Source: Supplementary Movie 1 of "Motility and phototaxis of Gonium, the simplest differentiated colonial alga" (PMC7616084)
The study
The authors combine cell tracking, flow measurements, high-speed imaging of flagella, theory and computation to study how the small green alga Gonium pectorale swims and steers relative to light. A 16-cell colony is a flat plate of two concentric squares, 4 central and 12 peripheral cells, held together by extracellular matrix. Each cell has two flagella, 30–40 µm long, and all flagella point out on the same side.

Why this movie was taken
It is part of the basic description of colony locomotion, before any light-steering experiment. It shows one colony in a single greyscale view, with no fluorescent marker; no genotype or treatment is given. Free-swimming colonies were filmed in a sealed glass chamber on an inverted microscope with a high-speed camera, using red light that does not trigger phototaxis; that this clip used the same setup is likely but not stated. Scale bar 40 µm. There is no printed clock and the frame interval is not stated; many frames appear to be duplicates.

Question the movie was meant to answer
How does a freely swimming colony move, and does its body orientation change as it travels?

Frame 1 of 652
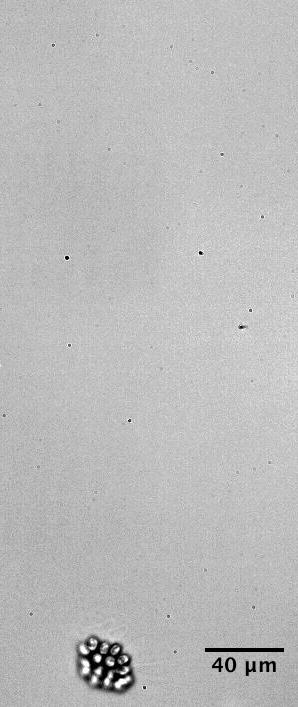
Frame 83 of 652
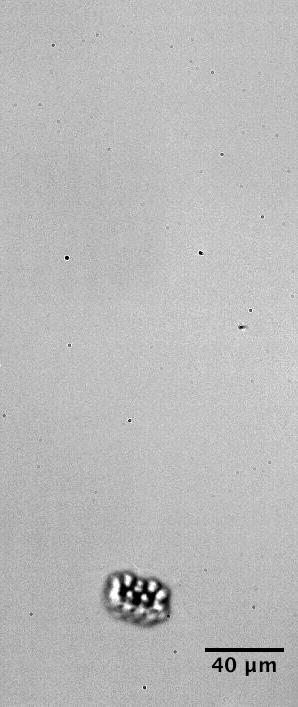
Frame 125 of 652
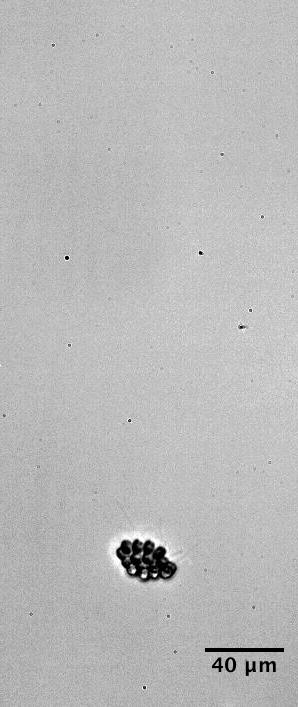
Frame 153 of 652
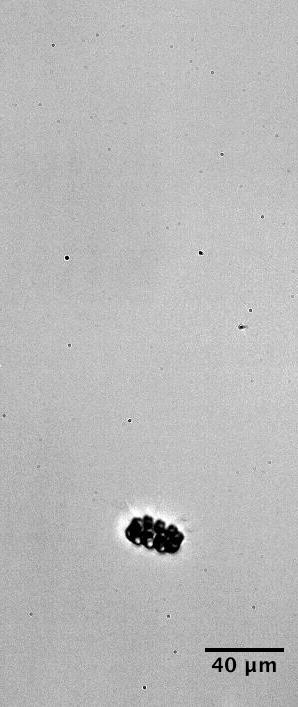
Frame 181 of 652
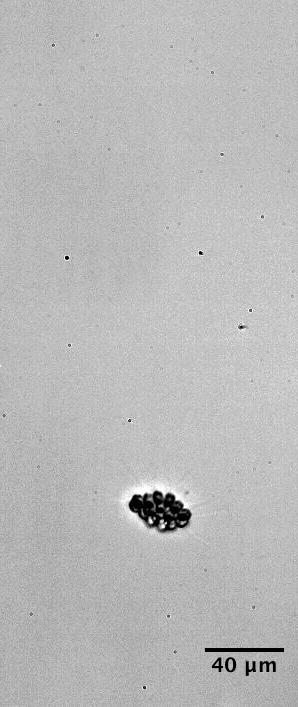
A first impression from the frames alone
The colony seems to return in depth against the direction its axis points. Frames: in every open view the leading cells look darker or more ring-like, and the trailing cells more bright-centred or smeared (e.g. 19, 56, 213, 298, 365, 431, 587, 651). When the whole colony is in the dark, haloed state (473-521), the leading cells are dark and blurred and the trailing cells are crisp. Both patterns put the leading edge on the same side of the trailing edge in depth throughout. Independently, the front cells' drift never reverses, which also says the same face stays in view. Yet the whole colony goes back and forth in contrast: bright and blurred near 75-93, dark near 125-181, bright near 242-261, partly recovered near 300, bright again near 353-409, dark near 465-535, bright by 632-651. Inference: it moves toward the bright side while the plate is open (about 40-75, 205-259, 540-651), as swimming along the plate's axis predicts. It moves back (about 93-149 and 409-473) while the plate is narrower but apparently still tilted the same way. Swimming strictly along the axis cannot do that. Sinking, a nearby wall, thrust oblique to the plate or refocusing could. This extends the notes' tilt reading to a possible depth oscillation, and it is a better test of helical swimming than the flat track.

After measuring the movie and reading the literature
Alga's backward depth slips may be refocusing
In one film of one swimming Gonium colony, the colony slips back through the focal plane three times although its plate always tilts the same way; these slips do not fit steady helical swimming well and may simply be the microscope being refocused, which could not be tested.

The cause is not settled: no refocus record, depth calibration or fixed in-chamber particle was available. What follows concerns one colony in one film.

Gonium is a flat plate that swims roughly face-first while spinning. If the plate stays tilted to one side of the focal plane, swimming along its axis should carry it steadily to that side. The first reader noticed that this colony goes back and forth.

The pattern is real. Contrast passes from bright to dark and back, with three falls and four rises. Tilt does not reverse: in 13 of 13 windows leading cells drift right and trailing cells left. Leading cells darken first in 3 of 3 falls, and trailing cells brighten first in the 2 of 4 rises that could be timed. So motion relative to the focal plane reverses while the plate faces the same way. A correction: the fall at 255-315 occurs at the same median tilt as the preceding rise, so narrowing is not required.

Why it reverses is less clear. Axis swimming predicts a net depth gain of 79-187 um, depending on assumed plate thickness, and none is seen. During the fastest fall the in-plane advance is unchanged. I therefore favour a moved focus, at about 45%.

Several results count against it. Only 1 of 3 falls is clearly faster than the rises; the other two overlap rise 2. Rise 4 is slower than predicted. In-plane speed dips weakly when focus changes fast (r = -0.20), and neither specks nor background give a clear refocus signal.

The published helix model permits velocity oblique to the plate, which weakens the idea that axis and motion must agree. It also predicts faster motion to the bright side when the plate is more open. The sign agrees, r = 0.28, but this is not beyond chance (p = 0.075, or 0.12 with brightness alone). The falls need roughly 28-93 degrees between axis and velocity, while the in-plane angle never exceeds 19. Fall 3 is nearest to being acceptable. Sinking is too slow by my estimate; wall effects are untested.

The paper already prints part of this. Fig. 1c matches frames 441-641 at about 100 frames per second and shows one bright-dark-bright cycle, discussed only as rotation. Figs 2, 3 and 5 add no depth measurement. None of four other movies can test it. Acquisition records, or a particle fixed in the chamber, would decide. Until then contrast in this clip should not be read as the colony's own depth.

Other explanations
Oblique thrust in the published helix model, about 20%. For: the model gives velocity a component across the plate axis, so depth velocity can reverse at fixed tilt sign; tilt maxima near frames 21, 241, 521 are about one body turn apart (roughly 240-270 frames); depth velocity follows openness with the predicted sign, r = 0.28. Against: that correlation is not distinguishable from chance (circular-shift p = 0.075; 0.12 with an intensity-only proxy). The 3 falls need 61-93, 42-68 and 28-50 deg between axis and velocity across the assumed plate thicknesses, while the in-plane angle, where a body-fixed component should appear with like amplitude, is at most 19 deg (mean 7.5, SD 5.1). The mean tilt still predicts a net gain. Fall 3 is the least secure of the three. No helix was fitted.
Real displacement by flow, wall or sinking, about 20%. For: allows motion against the axis; weak in-plane slowing (r = -0.20). Against: my order-of-magnitude sinking estimate is ~5 um/s, against ~22-114 um/s for the falls at 100 fps. Wall distance is unknown, so walls are untested.
Focus cue misleading (non-monotonic, saturated, uneven halo), about 15%. Against: cell drift gives tilt independently, and 3 falls and 2 rises show opposite lag order.
Brief tilt reversal: not supported, 13 of 13 windows keep drift sign.

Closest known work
PMC7616084 (source, opened): nearest. Same colony and film; helical swimming with velocity oblique to the plate axis. Differs: planar projections only, no depth and no reversal. What is left as new is only the measured 3-of-3 focus reversals at unchanged tilt sign, cause unknown.
PMC7616094 (opened, keyword passages): Chlamydomonas in 3D with two views; says Gonium's central cells propel it along the sheet normal; no Gonium depth data in those passages.
PMC7617974 (opened, keyword passages): helix arises when rotation and velocity are not parallel; Chlamydomonas.
PMC8531007, PMC5070036 (search openings only, not opened): Tetrahymena 3D helix; Volvox model.
Five searches returned no paper whose opening describes depth reversal in Gonium.

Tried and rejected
Mean brightness with a halo-including mask gave no usable depth cue, replaced in a check. Lead-minus-trail brightness as a tilt sign is non-monotonic, replaced by drift and order of crossing. Refocus signatures in specks, background and drifting particles: inconclusive. Near-duplicate frames: median noise correlation 0.011, maximum 0.79 for at least one pair, too rare to explain ~50-frame falls. Rises 1 and 3 could not be timed; one early lead crossing in rise 4 was discarded. My first claim of a sawtooth with fast falls was cut back: it holds for 1 of 3 falls.

